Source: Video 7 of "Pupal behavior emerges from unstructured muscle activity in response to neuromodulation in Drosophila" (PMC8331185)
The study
The authors image calcium in the body wall muscles of Drosophila pupae around pupal ecdysis, a hormone-controlled behavioral sequence, and test the part played by neuromodulators, including the peptide CCAP (crustacean cardioactive peptide).

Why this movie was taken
It tests the peptide on muscles in a live, opened (filleted) pupa, about 6 h after pupariation, with brain and ventral nerve cord removed. Muscles express the calcium sensor GCaMP6s (hlk>GCaMP6s; grayscale, brighter when calcium rises). Synthetic CCAP is added to the bath (final 0.5 µM per the methods); the film covers before and after, but the moment of addition is not marked in the frames shown. Single panel, widefield stereomicroscope, sampled at 2 Hz, played at 10 fps. The printed clock runs 00:00:00 to 00:04:00, labelled "s"; read as h:min:s, about 4 min, though this does not fit the frame count exactly. Scale bar 250 µm. The white outline is not explained.

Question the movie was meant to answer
Does muscle calcium change after CCAP is added, and if so, where and when?

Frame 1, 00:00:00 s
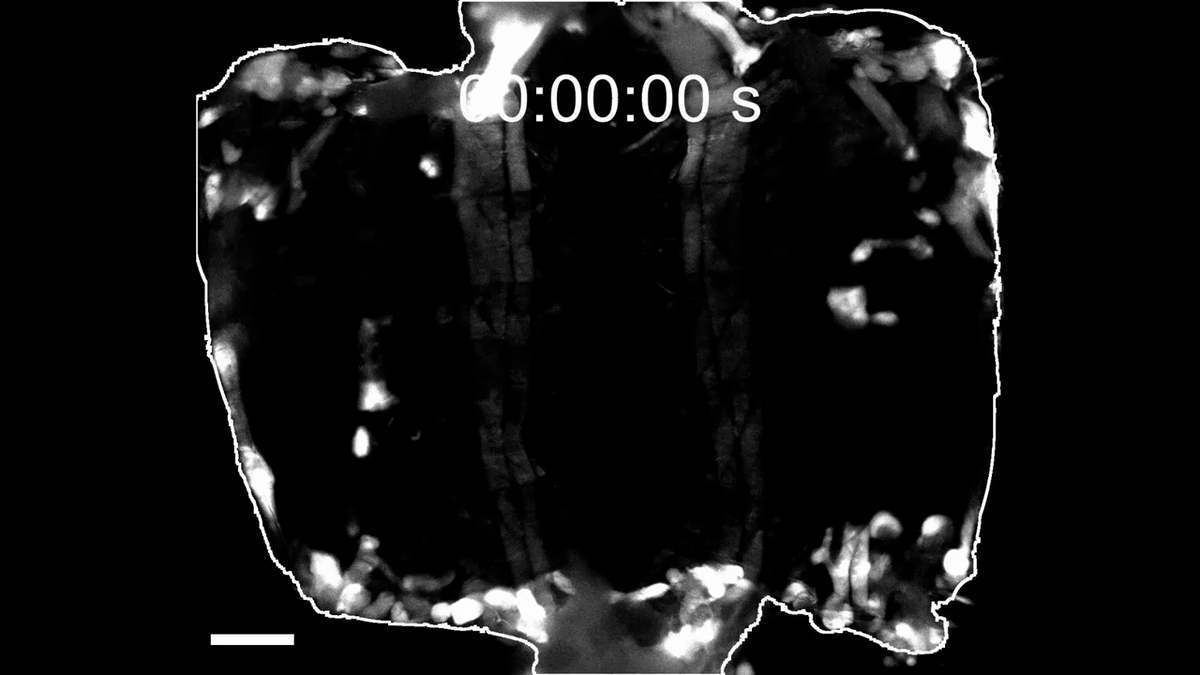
This is the pupal body wall laid open: segmentally repeated larval muscle fibers, each a single multinucleate cell anchored to the cuticle or epidermis, still serving the animal as it enters metamorphosis. Normally, motor neuron glutamate depolarizes a fiber, calcium enters and is released from internal stores, and the fiber shortens. Peptides from efferent neurons, CCAP among them, can adjust that excitability through G protein-coupled receptors. Here brain and nerve cord are gone, so patterned central commands cannot reach the muscle. Any response to bath CCAP must arise peripherally, in the fibers themselves or in surviving cut nerve terminals.

At the start most of the muscle is quiet. Two longitudinal columns flank the midline, with borders between segments visible, and their fibers show only dim, fairly even GCaMP6s signal, as expected for low resting calcium. The wide flanks between these columns and the cut edges are almost dark, so any fibers there are at low calcium or express little sensor. Isolated flank pieces and rounded clumps along the cut margins are already bright; they are probably injured, hypercontracted or degenerating muscle loaded with calcium, although thick, bunched tissue would also look brighter. The intact, dim fibers are therefore the informative baseline.

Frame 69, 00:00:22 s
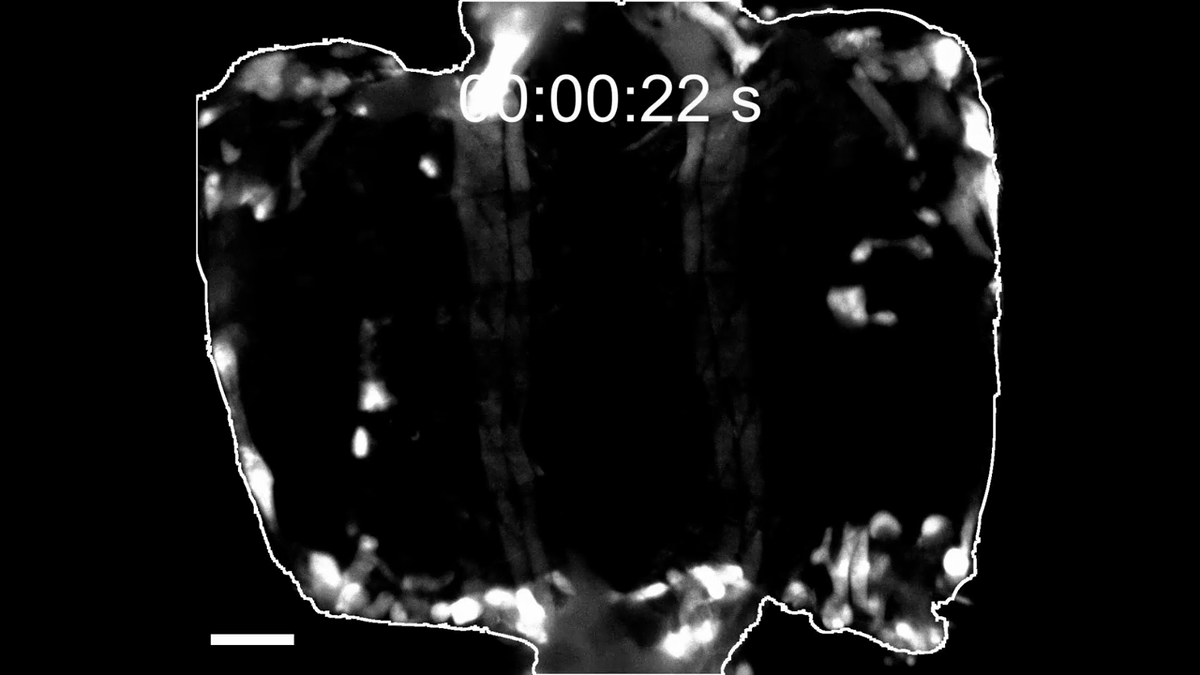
The muscles stay at rest for these 22 s. The fibers of both longitudinal columns hold nearly the same dim GCaMP6s signal, and none flashes, shortens or passes a calcium rise to the next segment. The columns fade by roughly a tenth while the image stays sharp, but the inert flank pieces fade too, some by as much, so this probably reflects bleaching or illumination rather than falling calcium; only the last second looks softer.

This quiet fits the loss of the nerve cord: without motor neuron firing, the fibers are not being driven to contract, and any spontaneous transmitter release from the cut terminals is too weak to raise calcium visibly across a fiber. The bright flank pieces and marginal clumps also keep their shape and almost all their signal, which supports damaged or bunched muscle with a sustained signal over fibers that are actively cycling calcium.

The fibers therefore give a stable baseline, with nothing in the frames so far marking that CCAP has been added.

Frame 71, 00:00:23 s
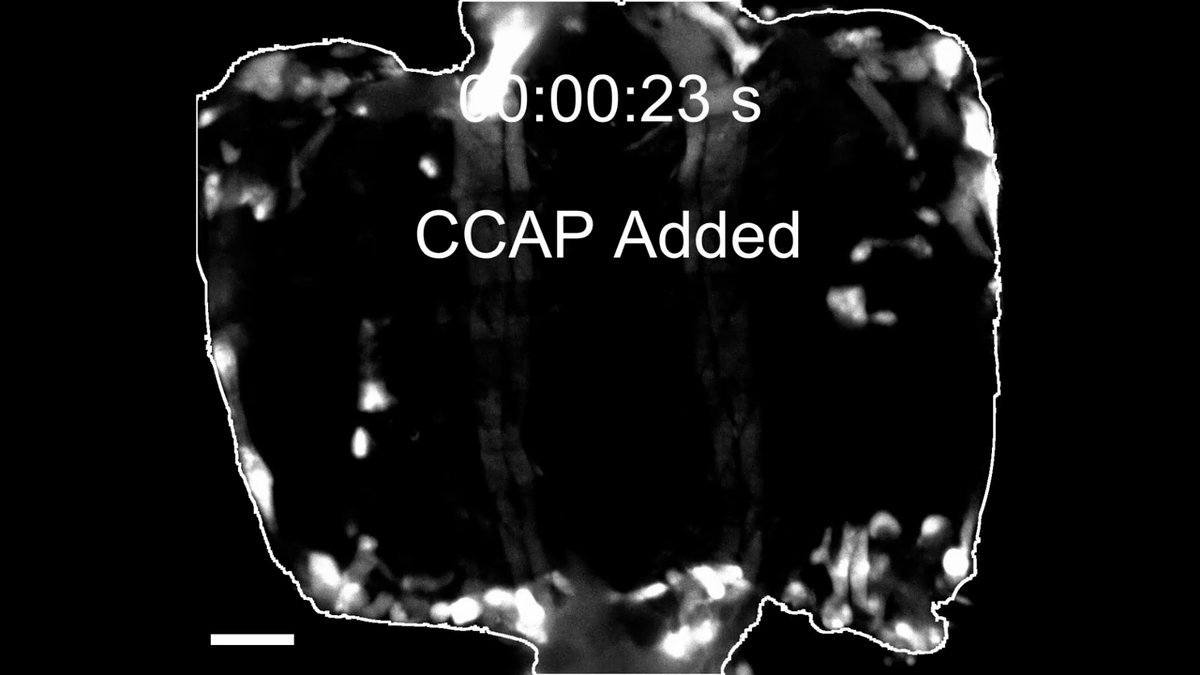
CCAP now enters the bath, as the printed caption marks at 23 s, but the muscles have not yet answered. The fibers of both longitudinal columns keep their dim resting GCaMP6s signal, with no flash, shortening or spread between segments, and the bright marginal clumps also hold steady. If the caption is accurate, the first 22 s are a true baseline without added peptide.

A lag is expected. The peptide must mix through the bath and reach the fibers or cut nerve terminals, then probably act through its G protein-coupled receptor and second messengers, which is slower than glutamate opening ion channels. One second of silence therefore says nothing against an effect. The fluid addition itself has also not visibly triggered contraction so far.

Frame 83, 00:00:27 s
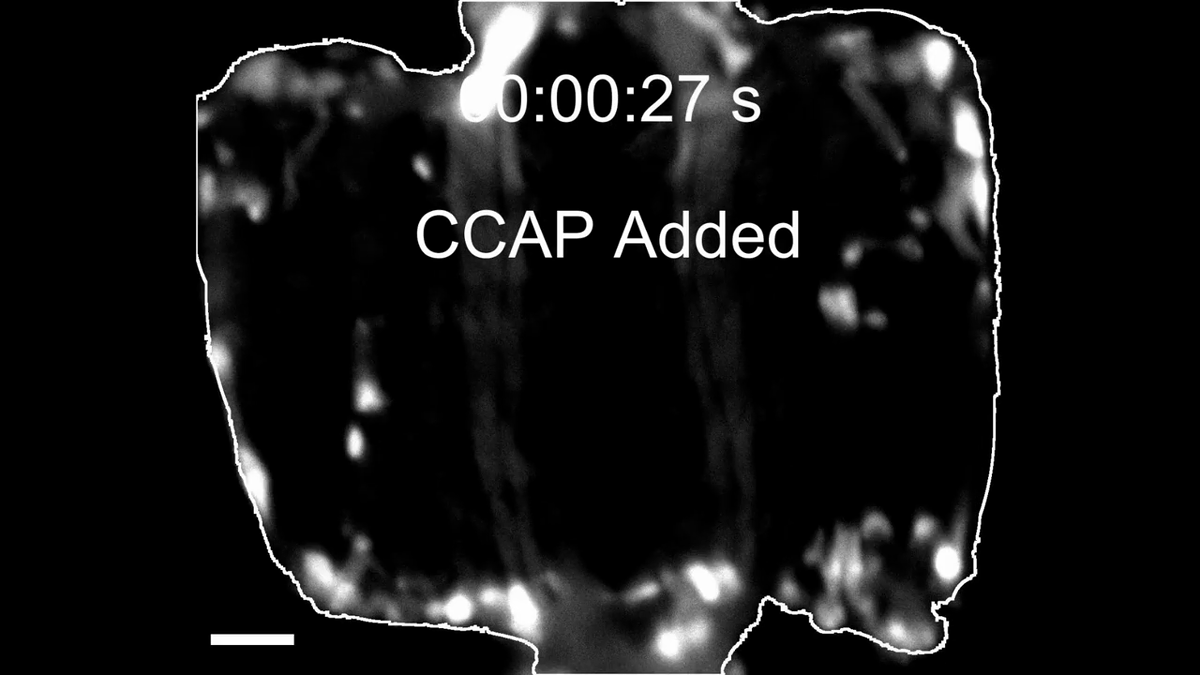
The muscles show no localized calcium response in the first 4 s after the marked CCAP addition. No fiber or segment flashes ahead of its neighbours. The longitudinal columns do brighten a little, one of them about twofold from a very low level, but by 27 s the whole body wall has shifted and lost focus, most likely because the added fluid disturbed the bath. Some inert pieces brighten and others fade at the same moment, so a change of tilt or focus probably accounts for much of this, and it cannot yet be read as calcium. Nor is this contraction: the flank pieces keep their spacing, whereas shortening fibers would draw their attachment points together.

The disturbance is still useful as an accidental mechanical control. Stretch or flow can raise calcium in some muscles, but here it has set off no flash or wave so far. A slow peptide response remains possible, since CCAP may still be mixing and any receptor signalling through second messengers probably needs more time to change fiber or terminal excitability.

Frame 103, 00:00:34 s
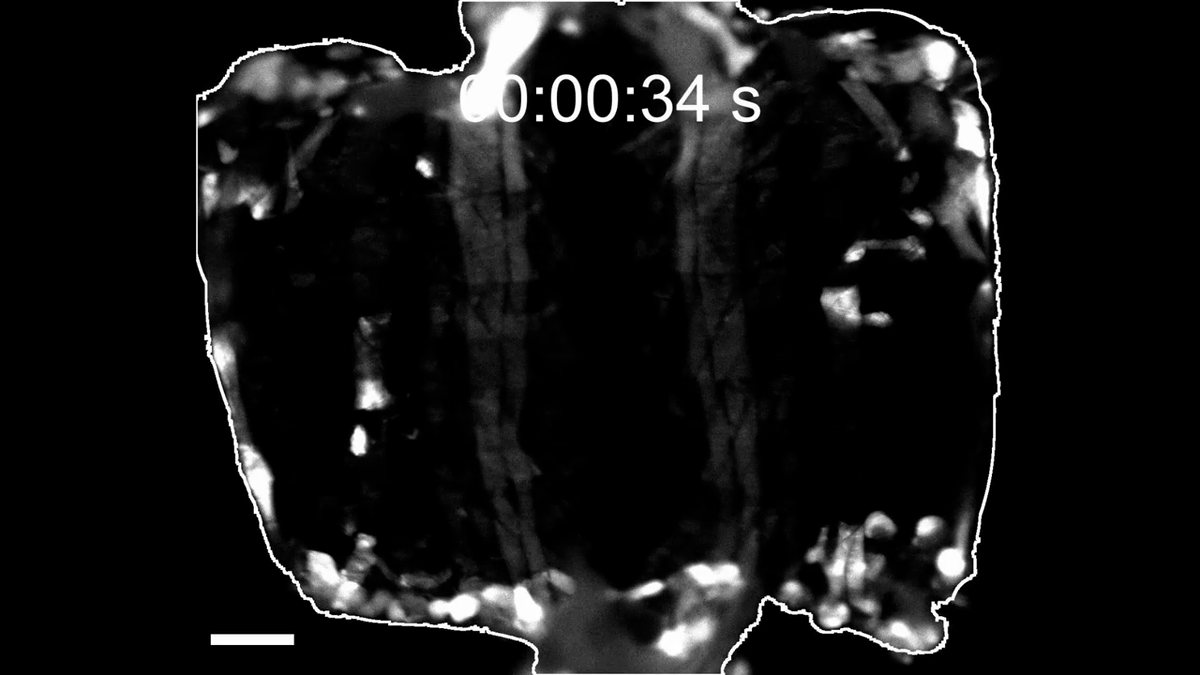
The muscles show no flash or travelling wave about 11 s after CCAP addition began, yet the longitudinal fibers have not simply returned to their earlier state. Focus recovers over about 30 to 34 s, as the flank pieces and marginal clumps regain their edges. The columns, however, are now brighter than when last sharp before the addition, by roughly 1.6-fold in the brightest part and 2- to 3-fold elsewhere, whereas the marginal clumps are only back at their old level. Faint flank muscle next to one column has also become just visible. The display cuts off the lowest signal, so these ratios are exaggerated. The rise began as the fluid went in and stopped when the tissue settled, which fits the midline muscles coming to rest at a different height, but a small, fast, uniform calcium rise cannot be excluded. Attachment points do not draw together.

The fibers appear intact, with even sensor signal, crossed by thin dark lines that are probably tracheae or nerve branches. They therefore seem to have survived the disturbance and should still be able to respond.

The caption persists to 33 s, so 23 s may mark the start of an addition period rather than a single moment. Peptide may still be mixing, or its receptor signalling may still be building toward the threshold for activity.

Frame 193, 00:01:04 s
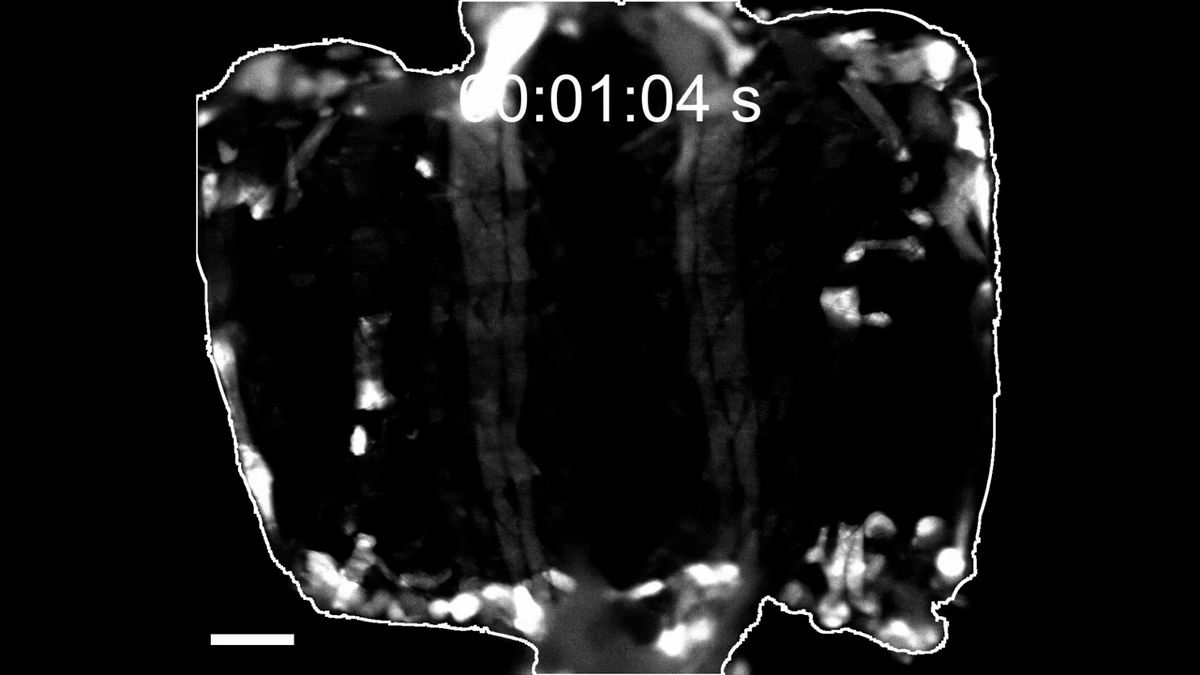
Most muscles are still at rest at 64 s, about 41 s after CCAP addition began, but the first sign of a response may just be appearing. In the flank, two fibers of the first transverse group on one side, barely visible until now, gain a little GCaMP6s signal over about 1:02 to 1:04, while nearby inert tissue levels off. The change is close to the limit of detection and needs the next frames to confirm it.

The fibers of both longitudinal columns hold the level they reached after the disturbance, fading only slightly, and their segment borders and attachment points hold position. Focus is now steady, so the step at the time of addition has not grown into a progressive calcium rise. A brief twitch between the sampled moments could still have been missed.

This argues against CCAP opening a large, fast calcium entry route in these fibers, as glutamate does. Slow penetration of peptide to the fibers or cut terminals, or second-messenger signalling that gradually raises excitability, would fit better; the longitudinal fibers may simply respond weakly or not at all.

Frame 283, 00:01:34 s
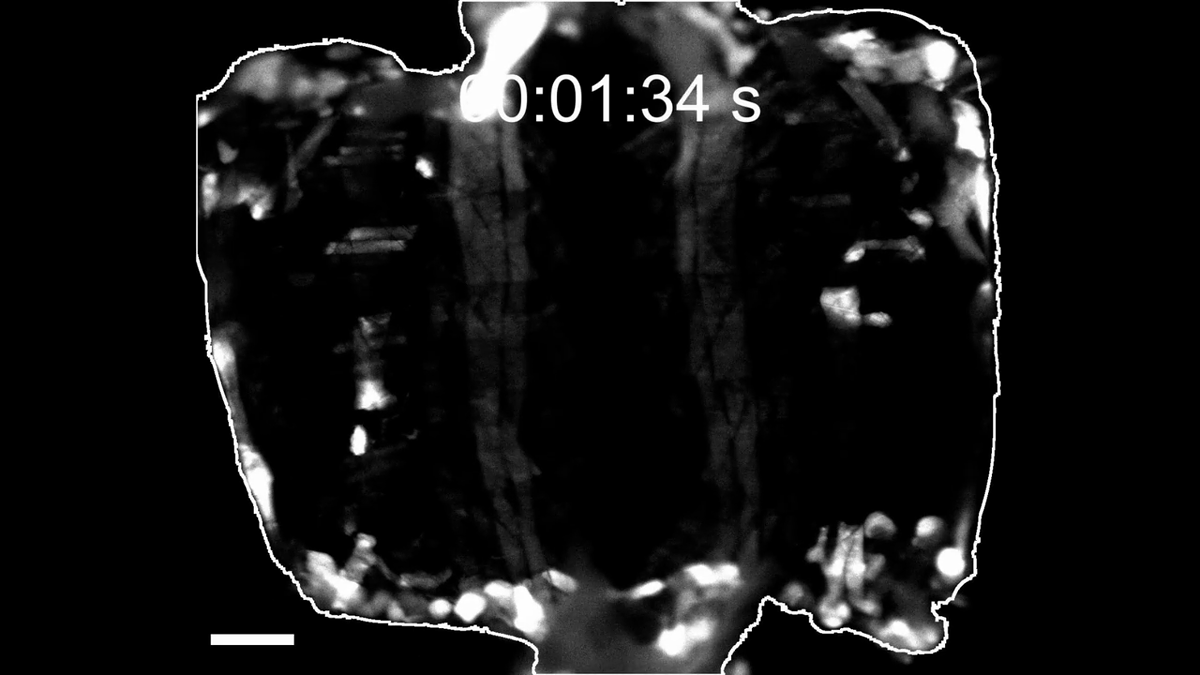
The muscles now respond, but only a subset of them. In the flanks, fibers running across the body axis, probably lateral transverse muscles, load calcium and emerge from near darkness as thin parallel GCaMP6s bars repeated by segment. The first group on one flank is clearly rising by about 1:06, some 40 s after CCAP addition began, and the second follows from about 1:09 to 1:18; both brighten to 1:34. These two segments, taken as anterior although the frames do not label the ends, lead; fainter bars follow farther back and on the opposite flank, where the second group becomes visible from about 1:26.

Focus and the longitudinal columns are essentially unchanged, so this is a selective calcium rise. Its slow, graded build-up without flashes fits receptor and second-messenger signalling, either in these fibers or through their cut terminals. Selectivity may reflect where the CCAP receptor is present; the side difference may reflect uneven peptide access or tissue health. No shortening is evident yet.

The dark flanks therefore held some sensor-expressing fibers at low calcium, resolving the earlier ambiguity for these muscles. Without a vehicle control here, timing supports CCAP as the cause but does not prove it.

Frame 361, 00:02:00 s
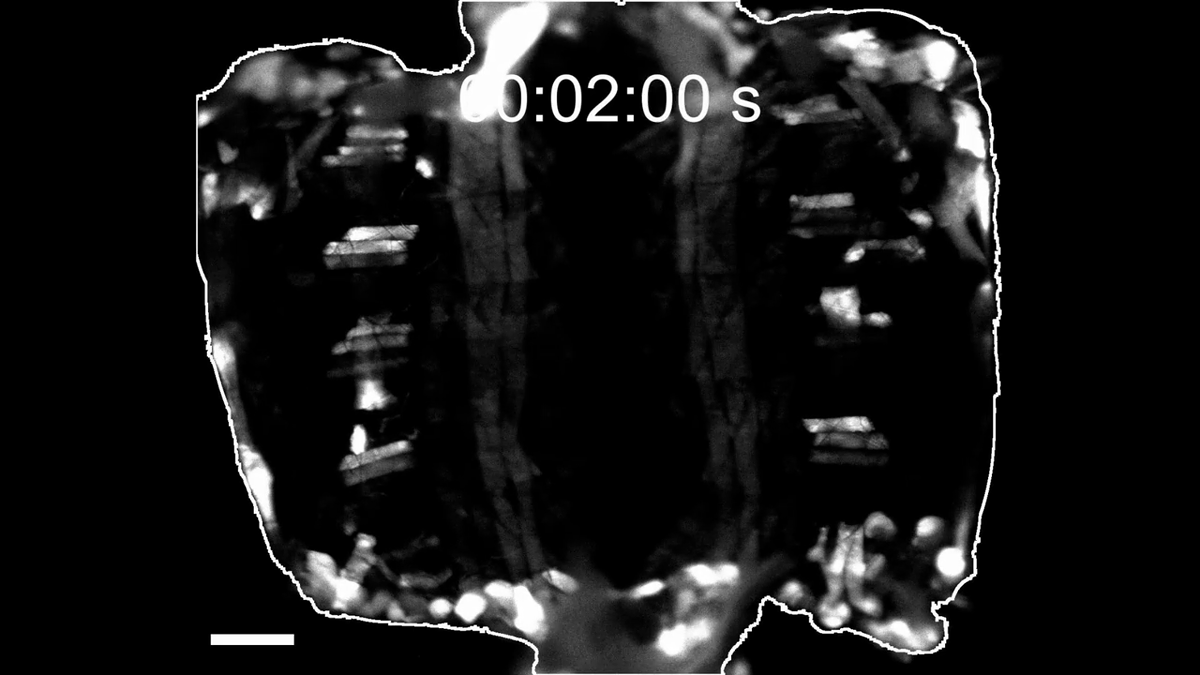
CCAP, if it is the cause, is now recruiting transverse fibers in most segments on both flanks, so the earlier side difference was largely one of delay. On the leading flank, the slow build-up of the two anterior groups turns into a steep rise that peaks at about 1:46; their foremost fibers then lose about a third of their signal by 1:56 while neighbours keep climbing. The opposite flank's second group rises steeply by 1:38. Posterior groups on both flanks take off within about 5 s, between 1:46 and 1:51, ahead of the main rise in the mid-body groups, which remain weaker. The foremost fiber of the opposite posterior group also dips by a quarter within about 4 s and recovers.

This order skips segments, so it is not a simple travelling wave. Within several groups one fiber leads and its neighbours follow, suggesting that each fiber crosses its own threshold. Slow receptor signalling probably raises excitability until calcium entry or store release takes off, in the fiber or through its terminals, and the partial falls show that removal still competes with that drive. Fiber ends show no clear shortening. The longitudinal columns stay dim, which strengthens the case for muscle-specific sensitivity.

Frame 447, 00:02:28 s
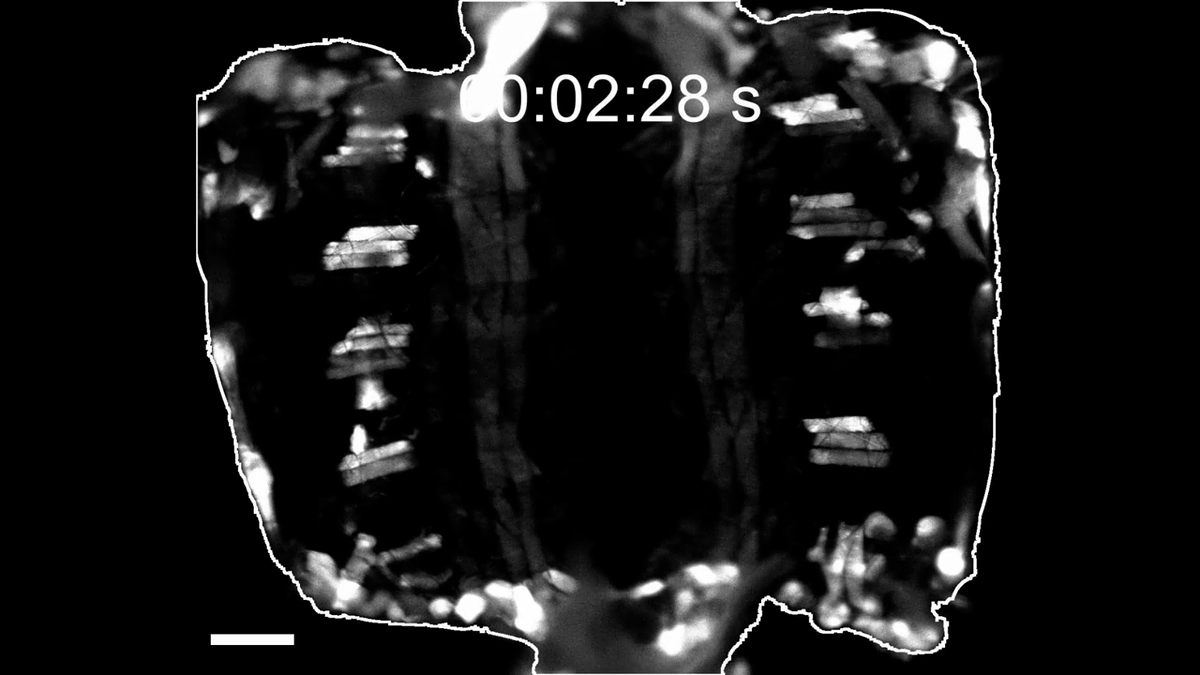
CCAP's presumed action is now spreading within the groups, as late transverse fibers join neighbours already loaded with calcium. On the slower flank, the first group more than doubles its GCaMP6s signal, the second group's hindmost fiber climbs steadily, and in the third group a fiber crossing the bright block rises steeply to 2:24. On the leading flank, the hindmost fibers of the second and third groups climb gradually. A slanting posterior fiber flashes at about 2:08, so the response may reach beyond the regular transverse groups.

Several recruited fibers do not simply stay bright. The slanting fiber loses more than half its signal by 2:16 before rising again, the foremost fiber of the slower flank's posterior group dips to a minimum near 2:09 and recovers, and the first fiber of the leading flank's third group falls by a quarter. The dips come at different times in different fibers while inert tissue stays steady, so they are calcium fluctuations of single fibers.

Adjacent fibers should meet nearly the same bath, so lags of tens of seconds between them argue against peptide delivery as the sole cause of timing. Fibers, or their terminals, probably differ in receptor level or excitability, and neighbours are not coupled tightly enough to fire together. The longitudinal columns remain dim despite sharing this bath.

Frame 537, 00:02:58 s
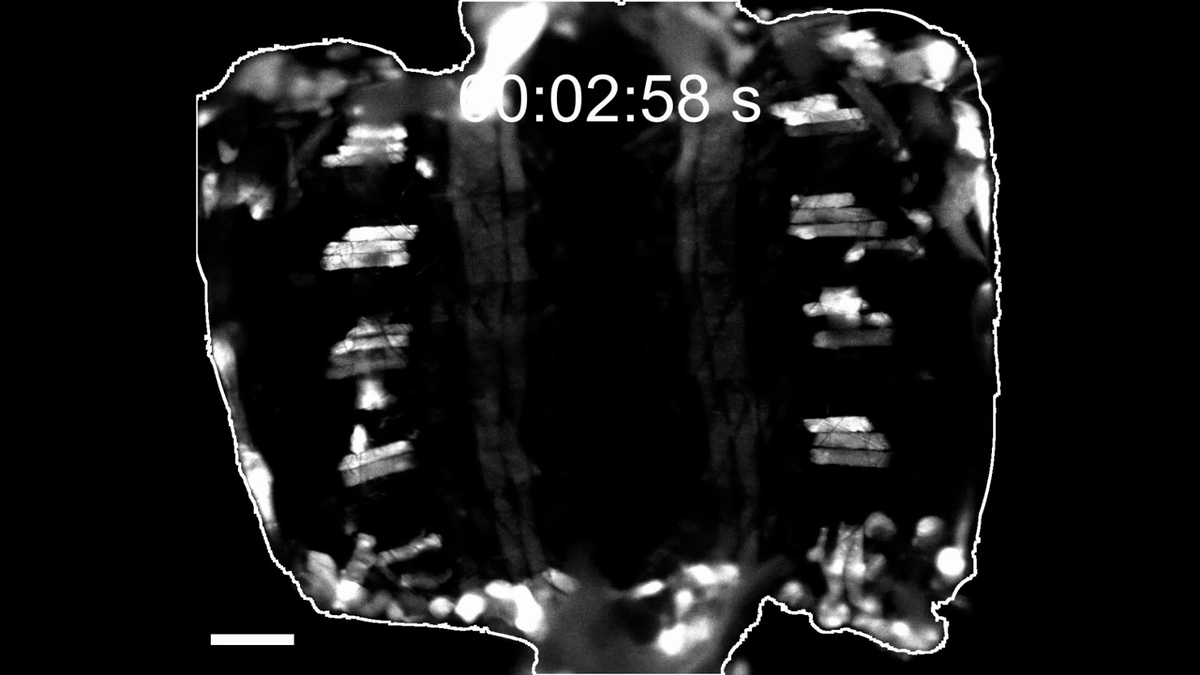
CCAP's presumed action now raises calcium mainly within groups already recruited, while individual fibers keep fluctuating. Late fibers load gradually: on the slower flank, the middle fiber of the second group and the hindmost fiber of the third gain GCaMP6s signal, narrowing the gap with their neighbours. The leading flank's second group drifts up and the slower flank's posterior group roughly holds. A small spot of muscle lateral to the slower flank's third and fourth groups becomes just detectable from about 2:38.

Superimposed on this, the fiber crossing the bright block falls by about 40% from its 2:26 peak by 2:36, the leading flank's foremost fiber dips by a fifth near 2:42 and recovers by 2:58, and the slanting fiber swings repeatedly. Neighbours do not dip together, so clearance or desensitization is winning briefly in single fibers even though the average drive still rises. Partial release and refilling of stores, or bursts of transmitter from cut terminals, could both produce this; the film does not separate them.

Persistent peptide in the bath probably sustains the drive. Fiber ends still barely move, so contraction may be weak or nearly isometric. In the study's film of intact pupae, similar segmentally repeated flank groups stay bright together for seconds during the Brace movement, so such muscles do normally work as a sustained set. The longitudinal columns remain dim and fade slowly, making mere delay a less likely explanation for their weak response; low receptor level or excitability fits better.

